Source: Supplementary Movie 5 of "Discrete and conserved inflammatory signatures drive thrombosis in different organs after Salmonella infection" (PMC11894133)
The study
The authors infect mice with attenuated Salmonella Typhimurium and ask which cells and signals are involved in blood clot formation in the spleen and liver. They use tissue staining, flow cytometry and imaging in living, anaesthetised mice.

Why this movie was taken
It is listed as the non-infected spleen control for the set labelled with anti-GPIb. Male C57BL/6 mice received fluorescent antibodies and were imaged by intravital microscopy on an inverted Leica SP8. Red is GPIb (platelets), used in some experiments instead of CD49b; blue is Ly6G (neutrophils); green is F4/80 (monocytic cells and macrophages). Single panel. The printed clock runs from 00:00:00 to 01:06:30, read as hours, minutes and seconds, about 10 s per distinct frame. Scale bar 100 µm.

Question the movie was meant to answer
Where are platelets, neutrophils and F4/80+ cells in the spleen, and how do their positions and signals behave over time?

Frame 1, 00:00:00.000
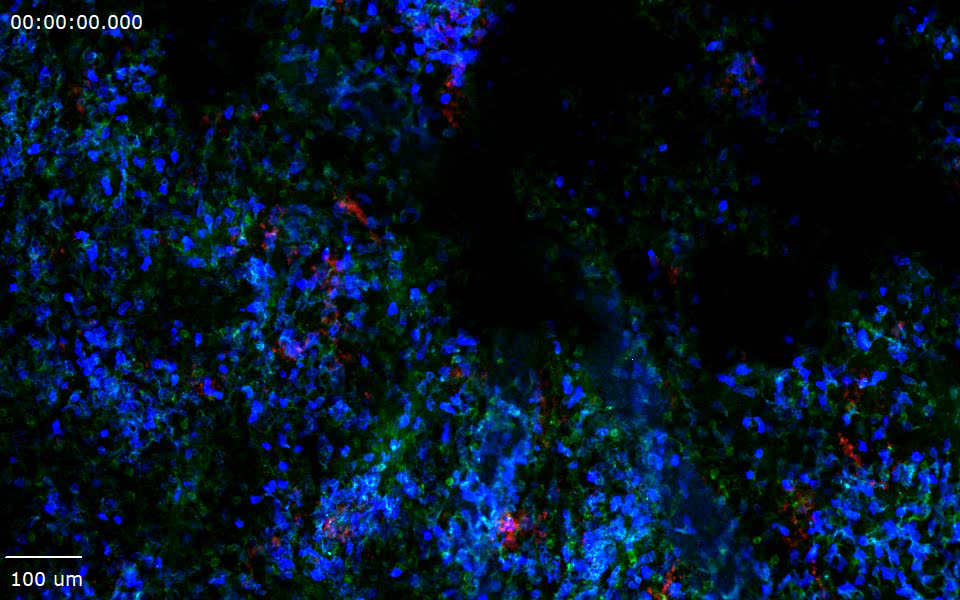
The spleen filters blood through its red pulp, where blood leaves open-ended vessels, percolates through a meshwork lined by macrophages and re-enters venous sinuses. F4/80+ macrophages remove aged cells and particles there, neutrophils patrol or wait in reserve, and platelets pool in the slow flow. GPIb is the platelet receptor for von Willebrand factor, so its label shows where platelets gather, but not whether they are activated or bound in fibrin. Mouse spleen also holds GPIb+ megakaryocytes, which could account for some larger patches. The movie tests whether these populations stay dispersed or build clots, probably without infection.

At the start, neutrophils are abundant: compact, strongly Ly6G+ cells lie scattered singly and in dense groups. Between them, F4/80 outlines a finer network of cell bodies and processes, as expected of red pulp macrophages. Weaker Ly6G signal on this network may be antibody captured by macrophages or spectral overlap. Platelet signal is sparse, in small clumps and short strands tens of micrometres long, some beside neutrophil groups; no large platelet mass fills a vessel. The cell-poor dark regions may be white pulp, large vessels or tissue out of focus. One frame cannot separate stable aggregates from platelets in transit.

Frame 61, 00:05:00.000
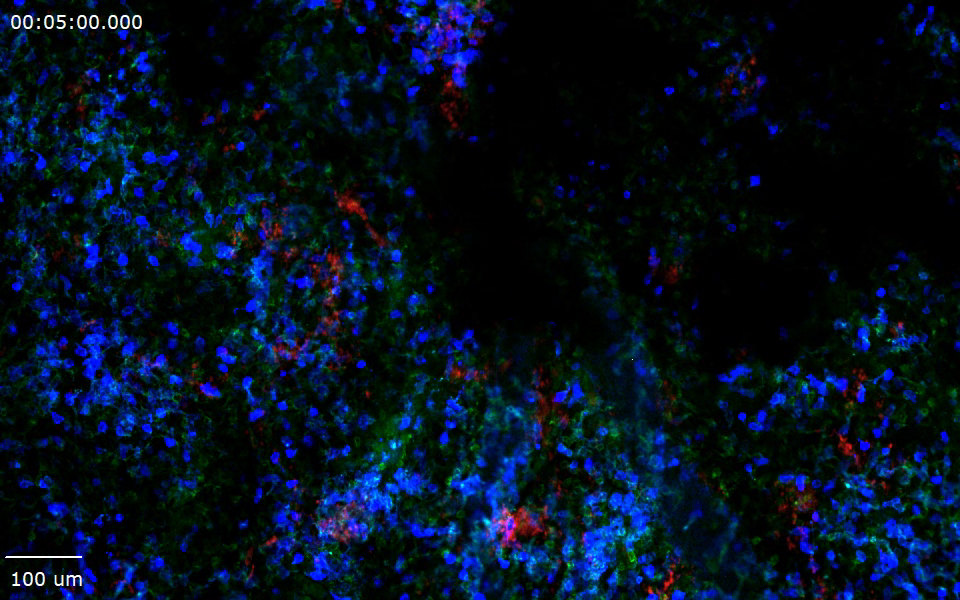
Platelets are being held at fixed sites in the spleen rather than simply washing through. The main GPIb+ strands and clumps keep their positions for five minutes, far longer than a freely flowing platelet would stay in view. Several also become gradually brighter or fuller, including the chain between neutrophils, the patch within a dense neutrophil group and a strand near the pale vessel-like band. Platelets could be slowing and adding to these sites, but continued antibody labelling or a small focus shift could also strengthen the signal. Stable retention fits splenic pooling or loose adhesion as well as early aggregation, and nothing here shows fibrin or a blocked vessel.

Neutrophils change shape and shift locally, probably crawling through the pulp, while their large groups persist without a clear influx toward platelets. The F4/80 network stays in place, as expected of resident macrophages. Its weaker Ly6G signal fades in places, perhaps through bleaching or focus change, so this is not evidence of neutrophil loss.

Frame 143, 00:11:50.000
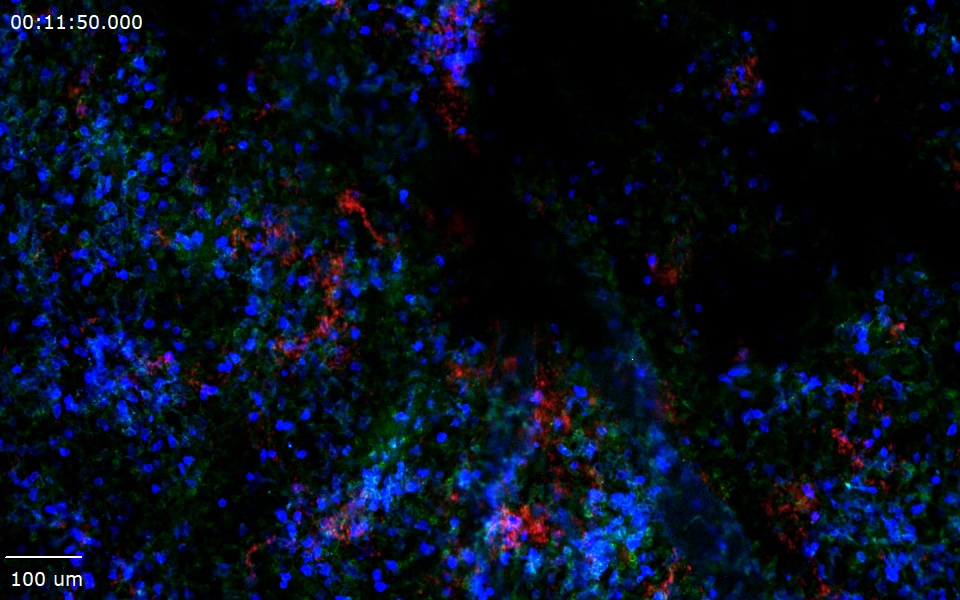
Platelet retention continues, and the existing sites fill in more than new ones form. The GPIb+ chain between neutrophils and the strand beside the vessel-like band become gradually denser and more continuous, while the thin isolated strand holds its shape and place. Signal also strengthens along the band's edge and spreads below the upper neutrophil group, probably as platelets lodge in slow-flow channels next to those already held. Ly6G and F4/80 network signals weaken in places meanwhile, so a general brightness rise cannot explain this; slow focal drift or continued antibody binding still could. No site becomes a large, vessel-filling mass.

Neutrophils keep crawling and rearranging locally without converging on platelets. A few Ly6G+ bodies overlap GPIb signal, and one stays near the same spot throughout, changing shape. That could be a neutrophil carrying or touching platelets, but cells stacked in depth would look alike. Proximity alone does not show that neutrophils drive the platelet gain.

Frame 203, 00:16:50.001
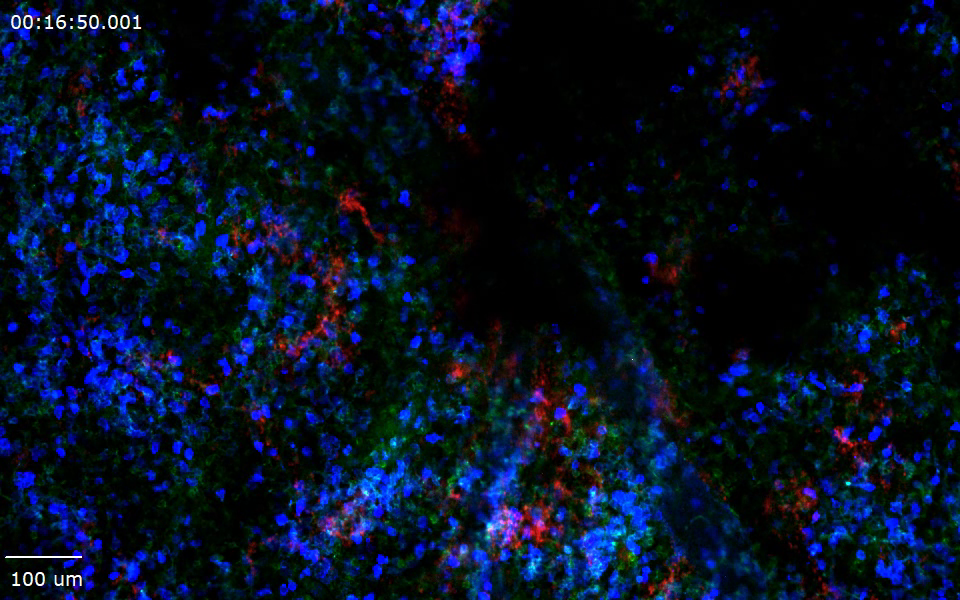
Platelet signal keeps building, mainly in the central pulp and beside the vessel-like band. The GPIb+ area grows from about 1.8 to 2.4% of the field in five minutes: GPIb strengthens by about a fifth in the chain between neutrophils, a third in the central strand and three quarters along the band's edge, while the patch in the left-hand neutrophil group barely changes. A weak trail also becomes clearer beside that group. Uneven growth at fixed sites fits platelets lodging in slow-flow channels, although continued antibody binding is not excluded, and no mass fills a vessel.

Most neutrophils stay within a few micrometres, some stretching, without gathering on platelets. Others are probably carried by blood: Ly6G+ bodies roughly 35–65 µm long lie along the band at 14:50, 15:50 and 16:10, each gone ten seconds later. Neutrophils smeared by motion during scanning would look like this, which supports the band being a perfused vessel.

In the last ten seconds, Ly6G on cells and the finer network strengthens by about a quarter across the left-hand pulp. So broad and quick a change is probably focal movement rather than recruitment.

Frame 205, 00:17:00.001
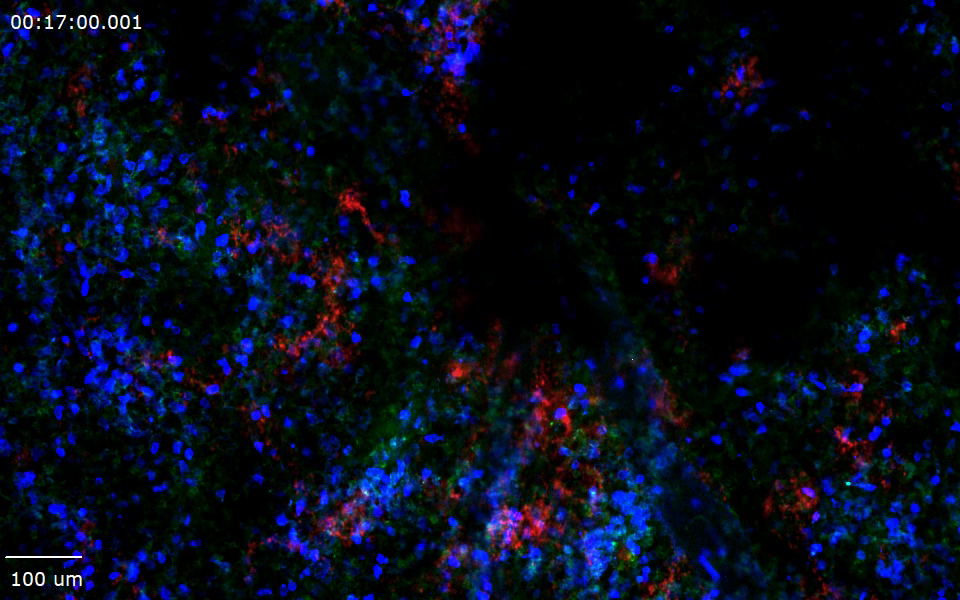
The spleen's cell populations have not reorganised in these ten seconds; the imaged plane has probably shifted slightly. Ly6G signal on the fine network and many dimmer cells drops across the left-hand pulp, reversing the recent rise. Resident macrophages and neutrophils could not leave and return so widely this fast, which supports the earlier reading of focal movement. GPIb strands look slightly clearer at the same time, including the chain between neutrophils and the patch in the right-hand pulp, but they keep their positions, so this is not evidence of new platelet capture. The platelets stay held while the view through them changes.

One elongated, strongly Ly6G+ body, about 50 µm long, appears inside the lower part of the vessel-like band, where none lay ten seconds before. Similar bodies have already appeared singly along the band, so it is probably another neutrophil in transit, smeared along the flow during scanning. Fainter rounded bodies beside it keep their places, as expected of cells held at the wall or lying just out of focus. No platelet mass forms around it.

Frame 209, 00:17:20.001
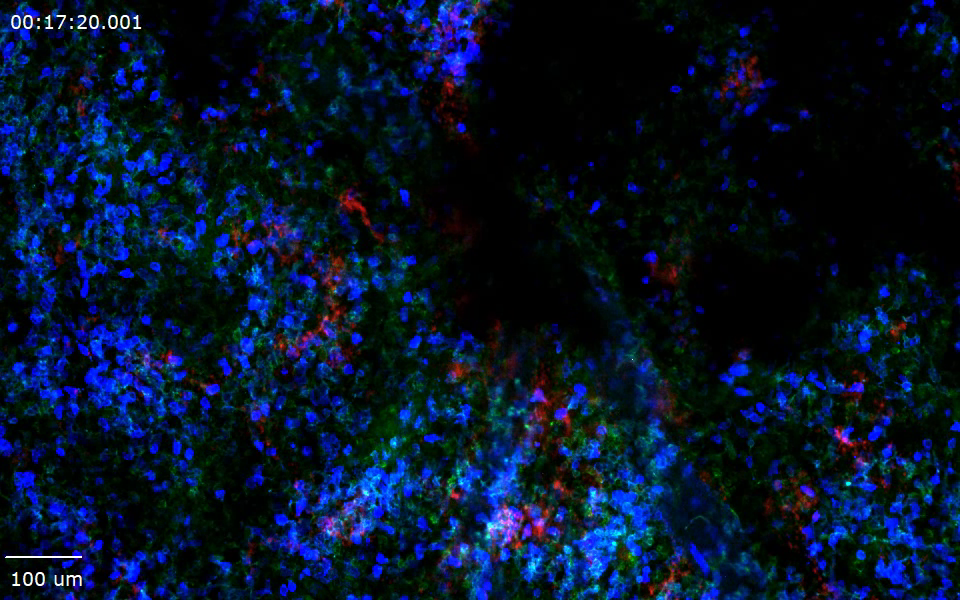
The spleen's cells stay in place while a slightly different depth of the red pulp comes into view. Over 20 s, in two similar steps, Ly6G-weak, F4/80-associated outlines sharpen into a mesh across the pulp on both sides of the vessel-like band, around neutrophils that have barely moved. Recruitment or new antibody uptake could not act so widely this fast. GPIb weakens meanwhile in the chain between neutrophils and above the lower dense neutrophil group, but the remaining signal lies at the same sites, so this is not evidence of clot breakup.

This opposite change suggests that the held platelets and much of the mesh lie at slightly different depths. The exchange is lopsided, however: Ly6G rises by more than half while GPIb falls by only about a tenth. Slow focal drift can therefore explain little of the steady GPIb gain before 17:00, when the mesh faded only modestly; platelet capture or continued antibody binding fits better.

The elongated Ly6G+ body seen in the band at 17:00 is gone at 17:10, and another lies about 30 µm away at 17:20. Two neutrophils passing through the vessel fit this better than one held at its wall.

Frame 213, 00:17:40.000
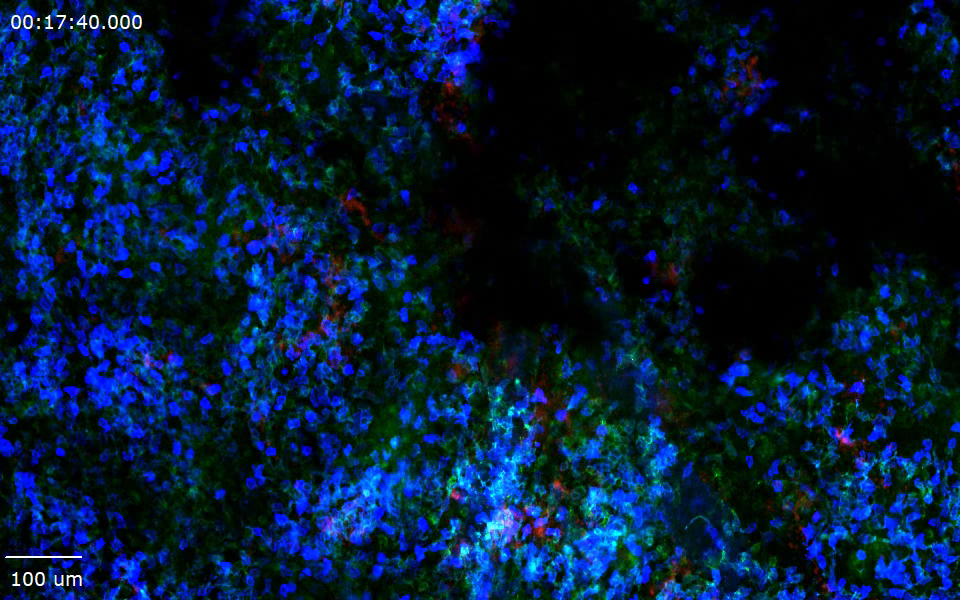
The spleen's populations hold their arrangement while the view moves further into the mesh-rich layer of red pulp. Over 20 s, most strongly in the first ten, cell outlines with weak Ly6G and some F4/80 brighten across the pulp and inside the lower neutrophil group, while GPIb dims by about a quarter, at nearly every site, without moving. Simultaneous platelet release at so many separate sites is unlikely, so the platelets probably remain held just out of focus.

Many newly clear outlines are rings with dark centres, as expected of antibody on cell surfaces. They could be F4/80+ macrophages that captured antibody, or less mature neutrophils, which in other mouse work carry less Ly6G than mature ones (PMC5503936); spectral overlap also remains possible.

The elongated Ly6G+ body in the vessel-like band is gone by 17:30, as expected of a neutrophil carried onward. A duller Ly6G+ body becomes clear at 17:40 beside a fine, curved F4/80+ process in the band. The process stays put and probably belongs to a resident macrophage; the body could be part of that cell or a neutrophil held at the wall.

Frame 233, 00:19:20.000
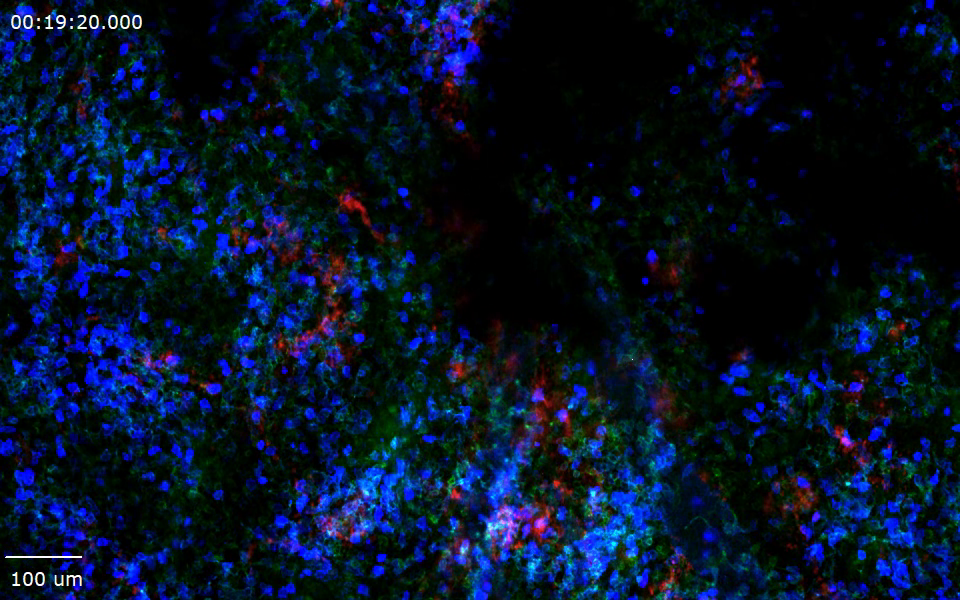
The spleen has kept its platelets in place, as they reappear at the same sites once the view returns toward their depth. GPIb stays weak until about 18:20, then recovers over the next minute in the chain between neutrophils, the short strand above it, the lower dense neutrophil group and the right-hand pulp. New aggregates would be unlikely to rebuild the same pattern at so many separate sites, so this supports retention and argues against release at 17:40. GPIb is almost back to its level of 16:50 although the mesh is still brighter than it was then, so some sites may have gained platelets or label meanwhile. No platelet mass fills a vessel.

The mesh with weak Ly6G and F4/80 fades as GPIb returns, again suggesting that the two lie at partly different depths. Neutrophils show only local rearrangement, without gathering on platelets.

The Ly6G+ body beside the curved process in the vessel-like band persists, changing from elongated to compact and shifting only about 10 µm since 17:40. It could be a neutrophil adhering and slowly crawling on the wall. A separate elongated body crosses nearby at 18:30 and is gone ten seconds later, so held and passing cells appear to share the vessel.

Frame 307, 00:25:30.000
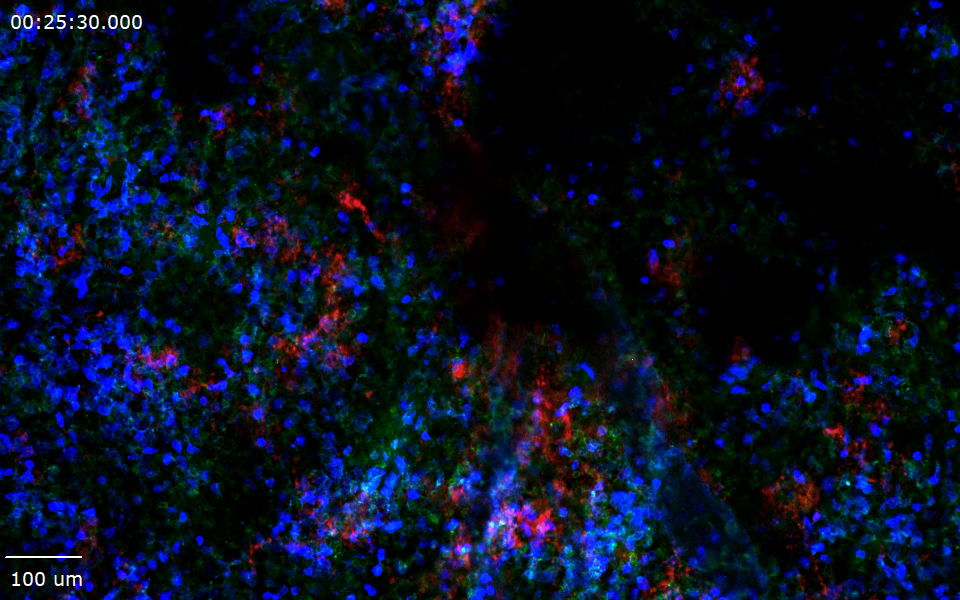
Platelets remain held at the established sites, and these fill in substantially over six minutes. After the view settles at about 20:10, the GPIb+ area grows from about 2.4 to 3.3% of the field. GPIb rises by more than half in the patch within the left-hand neutrophil group and by about a third in the central strand, but only by a tenth in the thin isolated strand. The Ly6G-weak mesh fades by only about 6% meanwhile, too little for focal drift to explain most of this gain, judging by the much larger mesh changes and small GPIb changes around 17:20. Local platelet capture or continued antibody binding is more likely. No large mass fills a vessel.

Neutrophils and platelets only partly move together: in the right-hand pulp, a Ly6G+ body overlapping a GPIb clump slides off it by about 22:20, then stays beside its edge while the clump widens. This suggests loose contact in one narrow channel, or overlap in depth, rather than firm binding.

Elongated Ly6G+ bodies lie along the vessel-like band at 21:20 and 22:00, and streaks 80–100 µm long cross the upper pulp at 22:20 and 23:30, each for a single frame. Neutrophils are probably carried through at least two perfused vessels.

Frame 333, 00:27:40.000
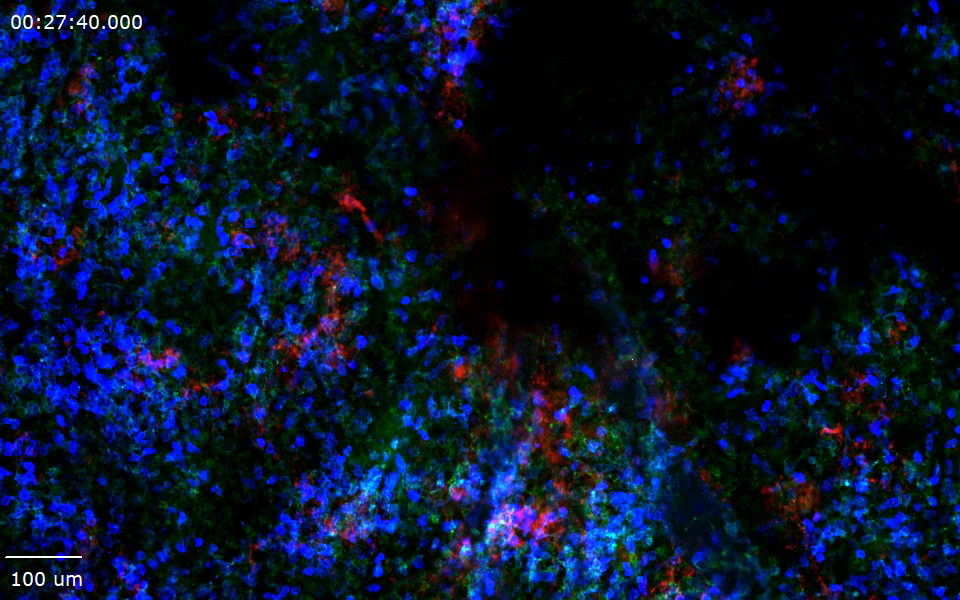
The spleen's platelets and leukocytes hold their arrangement for most of these two minutes, then a different depth of red pulp comes into view. Until 27:30, GPIb continues to strengthen by about 7% at its existing sites while the mesh hardly changes, and neutrophils make only small local shifts. Within the last ten seconds, outlines with weak Ly6G and F4/80 sharpen across the left-hand pulp and around the lower neutrophil group. Many more Ly6G+ bodies become evident there, too widely and quickly for recruitment from blood.

GPIb thins by less than a tenth at the same time in the isolated strand, the chain and the central patches, without moving. This repeats the opposite change seen at 17:20, supporting platelets and mesh at partly different depths rather than platelet release. It also shows how little a large change in the mesh alters GPIb, so the gain up to 27:30 is probably not focal drift.

Platelets therefore remain held and slowly increase in signal, without a vessel-filling mass or neutrophils converging on them. Splenic pooling, loose adhesion and continued antibody binding all remain possible.

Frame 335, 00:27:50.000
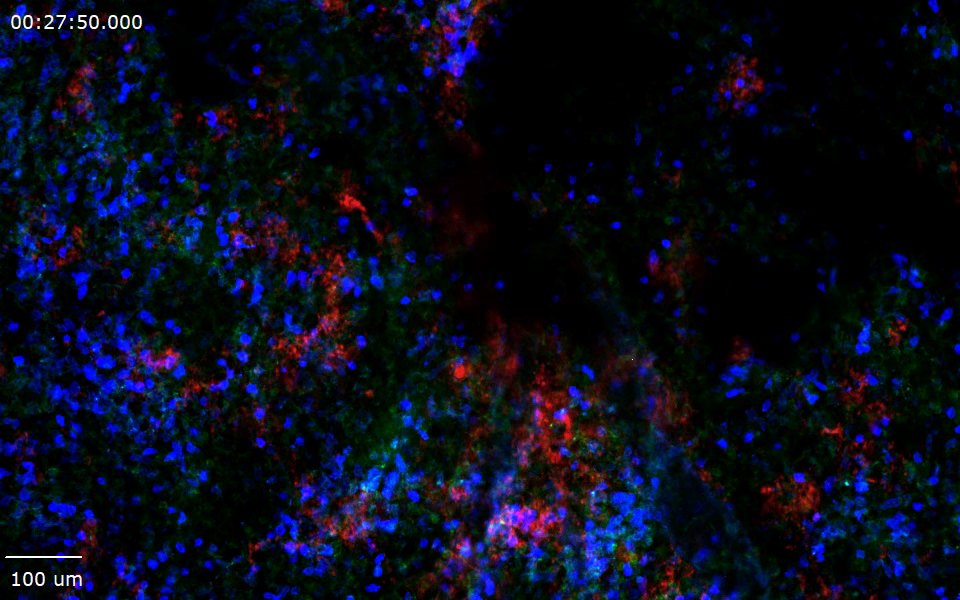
The spleen's platelets and neutrophils stay where they were while the view returns from the mesh-rich layer toward the depth of the held platelets. Within ten seconds, Ly6G-weak, F4/80-associated outlines fade on both sides of the vessel-like band, while many strongly Ly6G+ bodies remain at the same spots. GPIb becomes clearer in the chain, the central patches and the right-hand pulp without spreading to new sites. Neither mass cell departure nor simultaneous platelet capture could plausibly act so widely this fast, so the view of 27:40 was a brief focal excursion.

One compact, rounded GPIb+ body, roughly 15–20 µm across beside the large dark region, stays distinct at both depths, unlike the diffuse, granular patches. That is too large for a single platelet; it could be a small, tight aggregate or a megakaryocyte, and only nuclear staining or a clear outline would separate them. No platelet mass fills a vessel.

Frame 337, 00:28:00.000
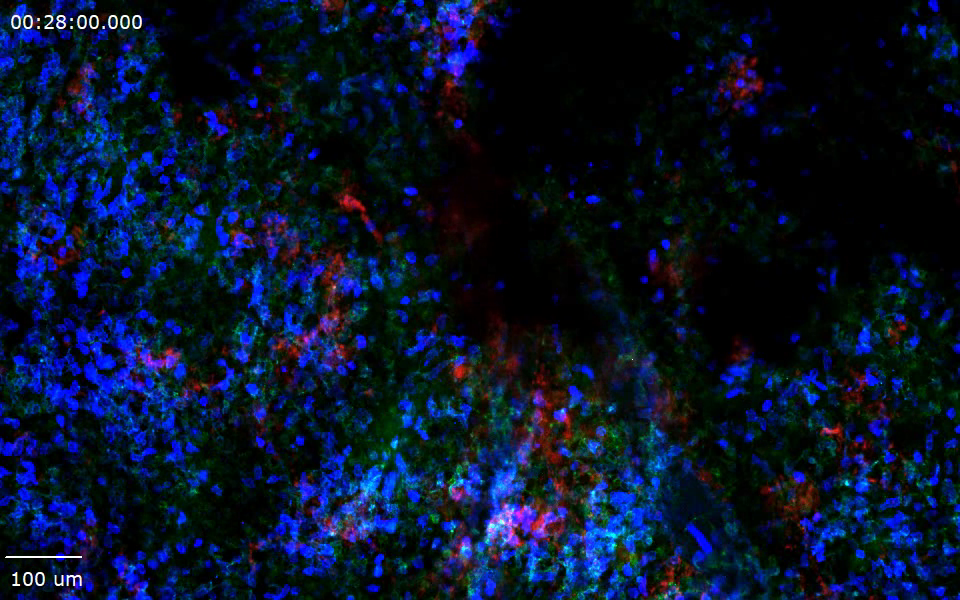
The spleen's cells stay in place while the mesh-rich layer of red pulp comes back into view, so 27:40 was not a single brief excursion as I suggested. The tissue seems to move repeatedly between depths, perhaps with breathing or gut movement. Within ten seconds, Ly6G-weak, F4/80-associated outlines sharpen across the pulp, while GPIb thins in the central patches and around the chain without moving, which again argues against platelet release.

Some of these outlines are branched, including cells near the compact GPIb+ body. That shape suits macrophages that captured antibody, or spectral overlap, better than immature neutrophils, though the rounder ring-shaped cells could still be either. The GPIb+ body itself persists, its identity unresolved.

A strongly Ly6G+ body, roughly 40–50 µm long, appears in the vessel-like band. This is long for one neutrophil, so it may be a cell smeared by movement during scanning, or several in file. Either would suit transit through a lumen, but a static cell brought into focus remains possible. No platelet mass accompanies it.

